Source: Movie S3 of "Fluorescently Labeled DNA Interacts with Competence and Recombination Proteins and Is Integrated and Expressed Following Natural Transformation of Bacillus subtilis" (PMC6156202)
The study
The authors give competent B. subtilis DNA covalently labelled with fluorescent dyes and follow the cells by microscopy, here in a microfluidic chamber at 37°C.

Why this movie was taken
B. subtilis 168 amyE::Pxyl-comK (xylose-induced comK raises the fraction of competent cells) received DyLight 650-labelled thrC Pspank-parB-gfp(ery) DNA, carrying an IPTG-inducible ParB-GFP gene with a parS site, and erythromycin resistance. Planned steps: DNA for 2 h, DNase I for 10 min, fresh medium for 1 h, then erythromycin medium for 16 h; IPTG throughout. Single panel: phase contrast (grey) with Cy5 (DyLight 650-DNA) and GFP (ParB-GFP) channels. Overlays are red and blue; probably red is Cy5 and blue is GFP, but this is not stated. Cells also have background fluorescence. Large dark discs are not named. Imaging was every 15 min; the interval between the 18 movie frames is not stated, and no clock is shown. Original pixel 0.0643 µm; 100× lens.

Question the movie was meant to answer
What happens to cell growth and to the two fluorescence signals over time, and how do they relate in individual cells?

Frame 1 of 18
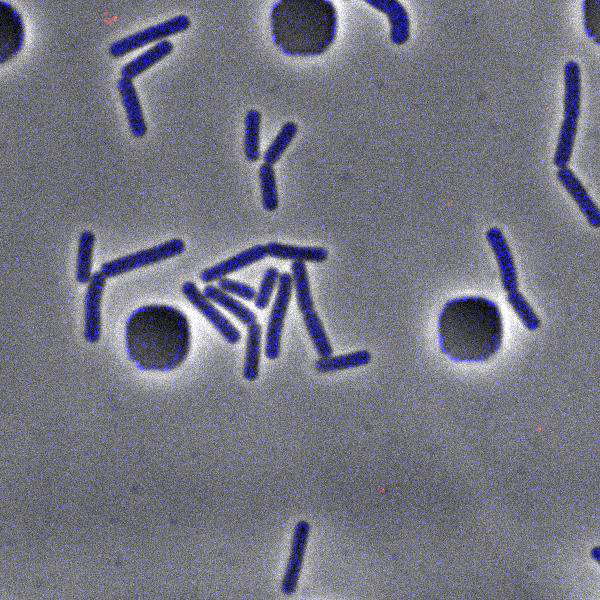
These rod-shaped *Bacillus subtilis* cells carry a xylose-inducible copy of *comK*, the master regulator of competence, so more of them than usual should build the DNA-uptake machinery. In work on this species, a pseudopilus and the receptor ComEA capture double-stranded DNA, one strand is degraded, and the other passes through the ComEC channel. RecA then pairs it with homologous chromosome, here at *thrC*. The DyLight label tests where the donor DNA goes. ParB-GFP tests whether it becomes a working gene: it must be expressed, and ParB clusters on double-stranded *parS*, so a bright focus would mark the integrated locus. Erythromycin will later test whether the resistance gene is expressed too.

At this point no cell shows evidence of uptake or expression. Every cell stands clearly above the medium in what is probably the GFP channel, but the signal fills it diffusely without a distinct focus, which fits background fluorescence. The few specks of probable DyLight-DNA lie away from cells, perhaps as DNA stuck to the chamber. The cells look intact, and several remain joined end to end or bent at a junction, as expected of dividing *B. subtilis* whose daughters have not fully separated. Space around them is open, so growth should be easy to follow. Competence itself is not visible, because nothing here reports ComK.

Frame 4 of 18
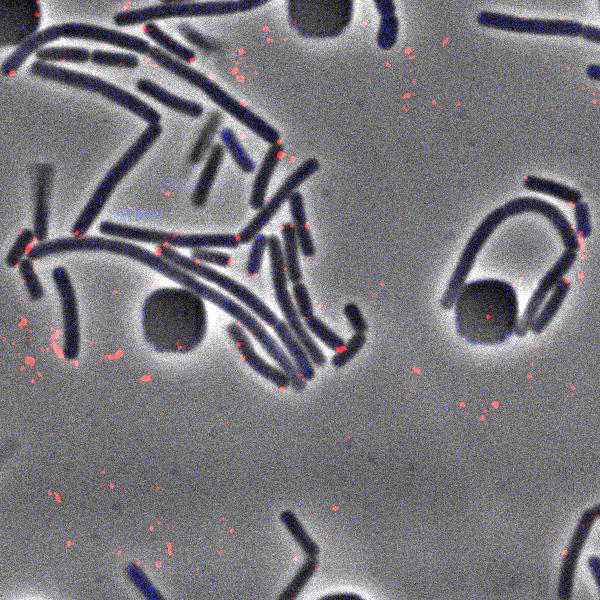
The competent subpopulation has probably bound donor DNA while holding back its growth. DyLight-DNA arrives by frame 2, sticking to the chamber and forming foci on many cells, often at poles, junctions or flanks. By frame 4 most chamber DNA has gone but some cell-associated foci remain, as expected if washing or DNase I removed exposed DNA. In other work on this species, DNase resistance marks DNA that has entered the space under the wall, not yet the cytoplasm [PMC8262900]; these images cannot separate the steps, and foci where cells touch are hard to assign.

Growth diverges within the central group. Its central short cell stays at 2.4 µm, a second short cell lengthens little, and a rod at the edge nearest the open chamber holds at about 3.9 µm in frames 3–4. All three carry foci, while longer neighbours extend into bending chains. ComGA, made under ComK, blocks elongation in competent cells [PMC4474612], which could explain this. DNA binding alone does not mark them, because growing chains carry foci too, and strong *comK* induction in growing cells can block division yet lengthen them [PMC12403567].

No convincing ParB-GFP focus appears, so uptake has not yet yielded visible expression.

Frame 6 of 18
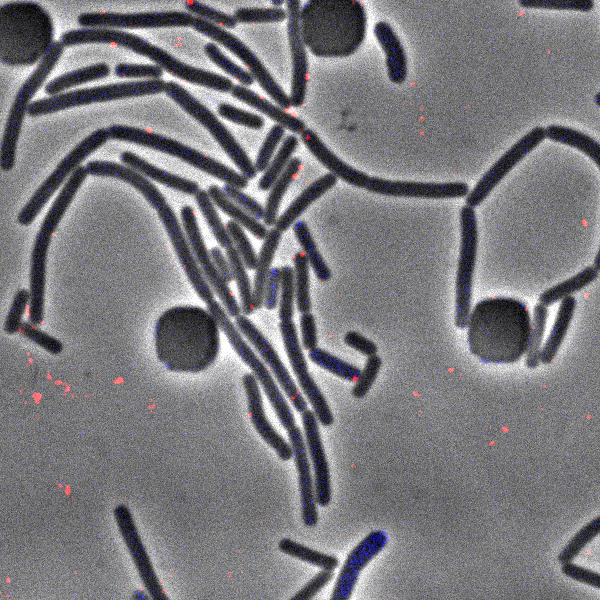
Two non-growing cells that carried DNA foci may now be starting to express the donor gene. The central short cell, still 2.4 µm long, gathers probable ParB-GFP signal near one pole in two successive frames, with a hint in frame 4; in frame 5 a DyLight focus still sits at its opposite pole. The edge rod, also unchanged in length, gains a spot at one end in frame 6, with DyLight at the contact between its flank and its neighbour's pole. If these are ParB bound at *parS*, one strand has integrated at *thrC* and been expressed, but the spots are weak and background could still explain them.

Most other cells keep elongating and dividing, so their chains buckle, crowd together and reach the neighbouring group. Their background signal falls mainly by bleaching or medium change, rather than dilution: an isolated cell near the upper disc has lengthened less than 20% since frame 1 yet lost about three-quarters of its signal. The central cell has lost only about half, which fits some new GFP.

DNA specks on chamber and chains thin out. The thick, bright cell newly in view has diffuse, patchy signal and no clear focus, so transformation, stress or high autofluorescence all remain possible.

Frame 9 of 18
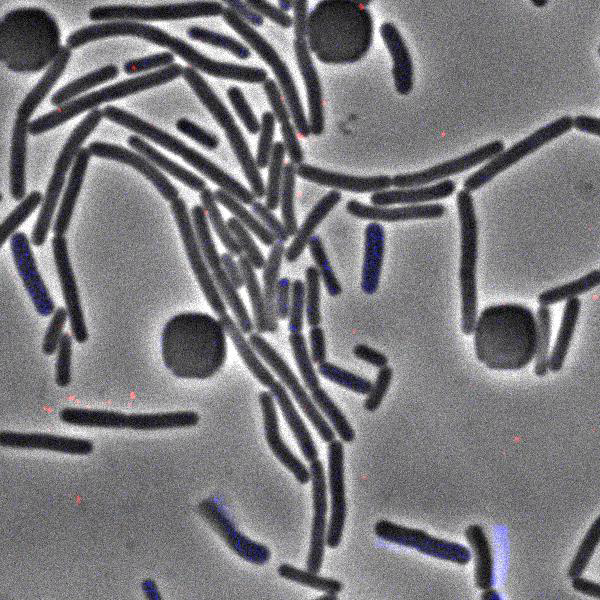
Both non-growing candidates now make a stronger case for donor-gene expression. In the central short cell the probable ParB-GFP signal consolidates into one spot near the same pole, strong in every frame. The edge rod carries spots of similar strength near its middle and ends, also in every frame. That fits ParB clustering on integrated *parS*, although more than one spot in a cell needs several copies, a moving locus or background. Neither cell has lengthened. No DyLight focus lies on the central cell's spot; beside the rod, one persists until frame 8 where its flank touches another cell's pole, so its owner is uncertain. By frame 9 a third spot appears near the end of a cell that has just divided from a growing chain.

The surrounding chains elongate more slowly: one long cell gains about 8% from frame 7 to frame 9. Erythromycin blocking ribosomes in untransformed cells could explain this, but so could crowding or nutrient limits; the timing is unknown. Some chains also separate at their junctions.

DyLight foci keep disappearing, through degradation, loss or bleaching. Several thicker cells with diffuse signal have drifted in. Ghost signals beside cells reflect movement between exposures, not released protein; frame 8 repeats frame 7's cell image, so displaced spots there are not real movement.

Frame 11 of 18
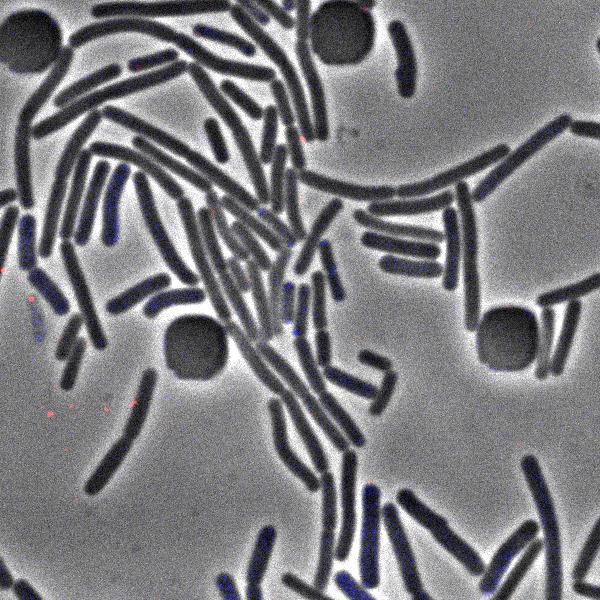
Growth of the resident chains has nearly stalled: two chain cells followed from frame 9 gain only 2–3% in length, with little new division, while the slow isolated cell near the upper disc gains about 8%. This continued slowdown strengthens the case for erythromycin stopping protein synthesis in untransformed cells, although the medium switch is not visible and starvation would look similar. The field still fills, but by arrival: cells drift into the pockets between chains and settle there, so their even or patchy signal says nothing about transformation here.

The central short cell keeps its probable ParB-GFP focus near the same pole, and the edge rod keeps its spots. The recently divided chain-end cell beside them now shows the brightest resident spot, at its far end by the junction, in both frames. Its parent was elongating until recently, so a GFP-like spot is not confined to cells that were arrested from the start. If these cells express the donor DNA, resistance has not yet restored visible growth.

Most remaining DyLight foci on residents have faded, and no candidate carries a clear one. Beside the left-hand chains, a newly arrived phase-dark cell with a polar DyLight focus turns pale by frame 11 while focus and weak GFP-channel signal stay with it. That suggests lysis, though lifting out of focus could look similar.

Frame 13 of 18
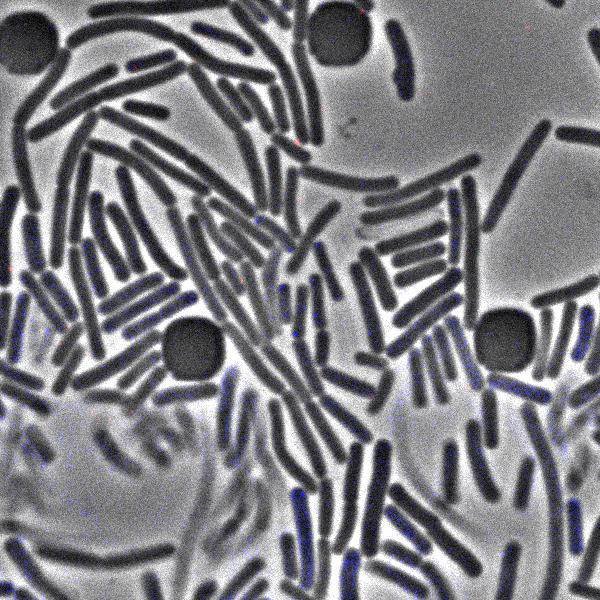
The resident chains stay almost arrested while many cells arrive from outside, so the crowding below and beside the groups is not growth here. Most newcomers are short single rods, and blurred ones were still moving during the exposure, by swimming or flow. Their numbers imply a source elsewhere, perhaps resistant cells multiplying upstream or unattached cells washed in; their diffuse signal, without persistent foci, cannot tell these apart. A long chain on the right has come apart at its junctions, so cells can separate with little elongation, whether by wall hydrolases or simple pushing.

No candidate transformant has lengthened. Their probable ParB-GFP spots nearly vanish in frame 12, but the whole field is out of focus there. By frame 13 the central cell's spot is back at the same pole, dimmer than before, the chain-end cell's spot by the junction is as bright as it was, and the edge rod again shows one at its upper end. A spot also appears in the non-growing cell between the rod and the chain-end cell, whose pole held a DyLight focus early on.

DyLight specks appear across cells, chamber and discs in frame 12, then mostly vanish. Because they come with the focus change, they are probably DNA or dye stuck at another depth, not fresh uptake.

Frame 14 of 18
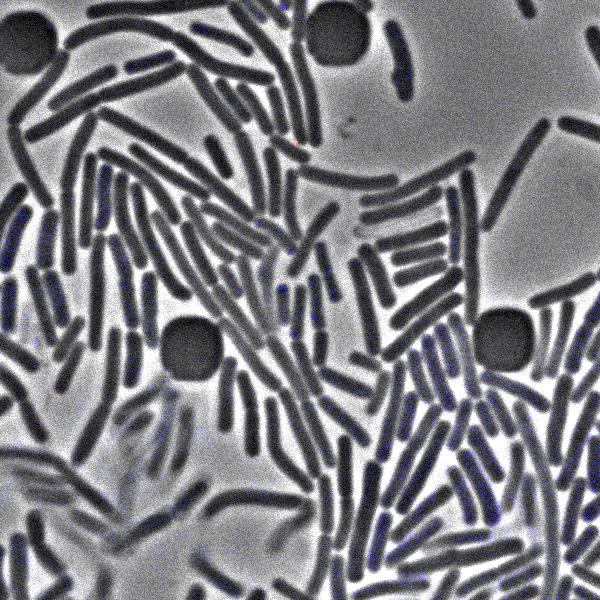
Cells from outside are filling the chamber much faster than the residents could by dividing. The space below the right-hand group held a few scattered rods one frame ago and is now packed with short, mostly single cells, sharp enough to have settled. Their diffuse signal looks stronger than that of the resident chains, but this is weak evidence of expression: cells that drifted in earlier were also bright and dimmed while they stayed, as unbleached autofluorescence would. Cells left of the nearby disc have been pushed or washed into new orientations. The resident chains shift slightly but barely lengthen, consistent with continued arrest.

The central short cell keeps its probable ParB-GFP spot near one pole, and the chain-end cell keeps the spot beside the junction. Another cell, lying diagonally just above the central cell, has carried a spot near one end since frames 10–11. None lengthens clearly, so any expression has still not brought growth.

A DyLight focus persists at the tip of a long resident chain above, without a ParB-GFP spot. It has hardly moved relative to the chamber since frame 9 and also touches a short neighbour, so it may be stuck DNA rather than DNA retained by either cell.

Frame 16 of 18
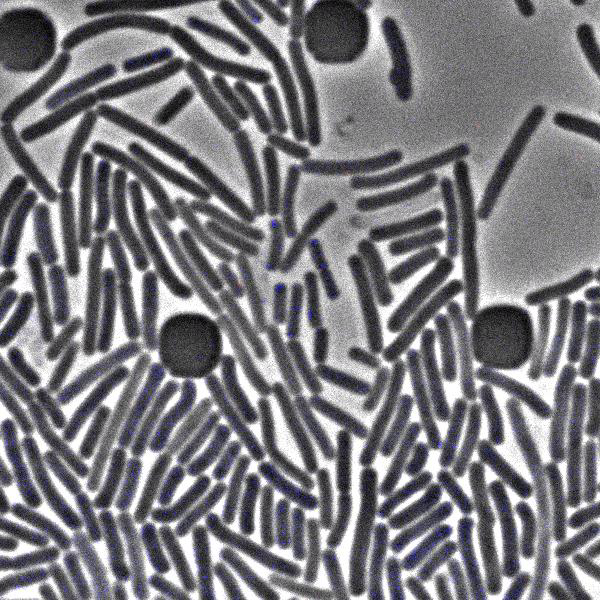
Arriving cells, rather than dividing residents, have now filled the lower left of the chamber. Newcomers are already packed there by frame 15, some still moving, and by frame 16 they have settled into parallel rafts, as stiff rods do when squeezed together. Some chains there before are swept out or displaced, so flow or pressure from growth elsewhere probably drives the exchange. The upper resident chains hardly lengthen, one long cell gaining about 3% since frame 13, and a loose cell in the pocket between them turns freely without growing.

The diffuse signal in the right-hand newcomers dims by about a third from frame 15 to frame 16 without focusing. That fits bleaching of autofluorescence and weakens it further as evidence of ParB-GFP expression or resistance.

The central short cell, the edge rod and the chain-end cell keep their probable ParB-GFP spots. The cell just above the central one has swung from diagonal to upright and carries its earlier spot with it, at its upper end, so the spot belongs to the cell and not to the chamber. None of these cells clearly grows. The DyLight focus at the chain tip fades and disappears, by bleaching, degradation or loss, with no ParB-GFP spot replacing it.

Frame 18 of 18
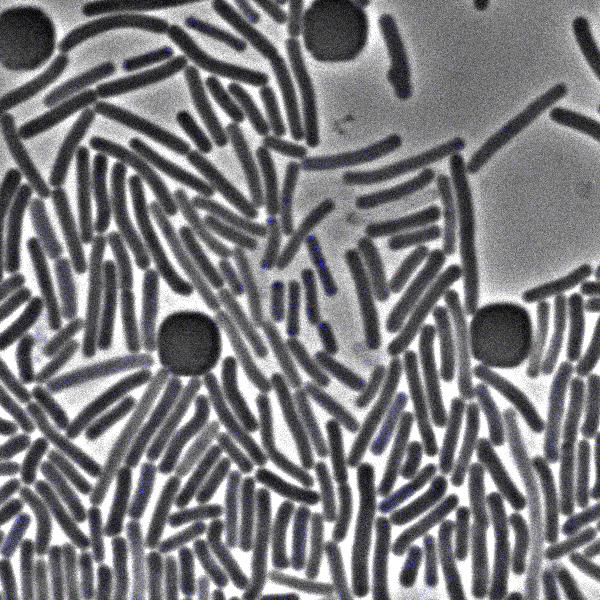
The crowded lower population seems to be jamming while the resident groups stay nearly arrested. Most reshuffling at lower left comes by frame 17, when short rods form a parallel palisade; afterwards most neighbours stay together and only slide or tilt a little, as expected once stiff cells block one another. Beside the open chamber, a long cell swings through about 20° at constant length, and the loose cell in the upper pocket also turns without growing, so flow or pushing moves them.

The swung cell keeps its probable ParB-GFP spot at the upper end, with another near the lower end. The edge rod still has bright spots along its length. The chain-end cell keeps its spot by the junction, but dimmer, and the central short cell's spot fades in frame 18 after being bright in frame 17. One more frame-18 spot lies at the end of a cell further down. The central cell and edge rod are still 2.4 and 3.9 µm long, so functional resistance is unproven.

No convincing DyLight focus remains on these cells. The central cell and edge rod had DNA foci early and GFP-like spots later, consistent with uptake, integration and expression, but weak spots and lost label leave that link only possible.

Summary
Competent *B. subtilis* takes up donor DNA as a single strand, which RecA can pair with the chromosome. DyLight follows the labelled DNA; a probable ParB-GFP focus would report donor *parS* and expression. Times are frame numbers: 18 frames 15 min apart would not cover the roughly 19 h plan, so frames cannot be converted to hours.

In frame 1, cells show only diffuse background. DyLight foci appear on cells and chamber by frame 2 and thin out by frames 4–6. Most residents elongate into buckling chains as background dims, mainly by bleaching or medium change, since a cell that grew less than 20% lost about three-quarters of its signal. The central short cell (2.4 µm) and a rod at the group's edge (3.9 µm) carry DNA and hardly lengthen, consistent with ComK-linked growth inhibition. GFP-like spots gather in both by frame 6 and strengthen in frames 7–8. A daughter of a growing chain gains a spot by frame 9.

Resident growth slows by frame 9 and nearly stalls by frame 11, consistent with erythromycin, crowding or starvation. Arriving cells fill the chamber, mostly from frame 13, then largely jam by frames 17–18.

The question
The movie answers partly. Most cells grow through frame 6, slow by frame 9, then creep: one long resident gains about 12% from frame 9 to frame 18. DyLight rises at frames 2–3, then declines until no convincing focus remains on the followed cells. GFP-like spots emerge later and persist in several residents; their loss in frame 12 is defocus. In the central cell and the edge rod DNA foci precede the spots, as uptake followed by integration and expression would predict, although some DNA remains nearby as the first spots form. The chain daughter shows that spots are not confined to cells arrested from the start. Many growing cells carry DNA early without later spots, so binding does not ensure expression. Spots are weak and channel identities inferred. In the companion movie with plain GFP, polar or punctate signal also occurs without ParB, so a spot alone does not prove *parS* binding. No candidate clearly resumes growth, so resistance is not shown.

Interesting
1. Newcomers are mostly short single rods, whereas residents form chains (frames 11–18), and bright newcomers dim after arriving, as unbleached background would. They could be motile cells, or resistant descendants growing upstream. The difference is clear, the cause a guess. A *hag* reporter, with recovery and genotyping of newcomers, would separate these.

2. Several resident chains come apart while barely elongating (frames 9–13). Wall hydrolases made earlier might finish separating daughters after growth stops, or neighbours might push them apart. I am fairly sure of the separation, not of the mechanism. Arresting *lytF* mutants and wild type with erythromycin, crowded and uncrowded, would test this.

3. The central cell stays the same length throughout and the edge rod from frame 3, well before the general arrest, yet they keep or gain GFP-channel signal as other cells fade. They may be held in competence by continued ComK, or be damaged cells whose autofluorescence mimics expression. The lack of growth is measured, but its cause is open. A ComK reporter, xylose removal, a viability dye, and controls with no DNA or DNA lacking *parS* would distinguish these.

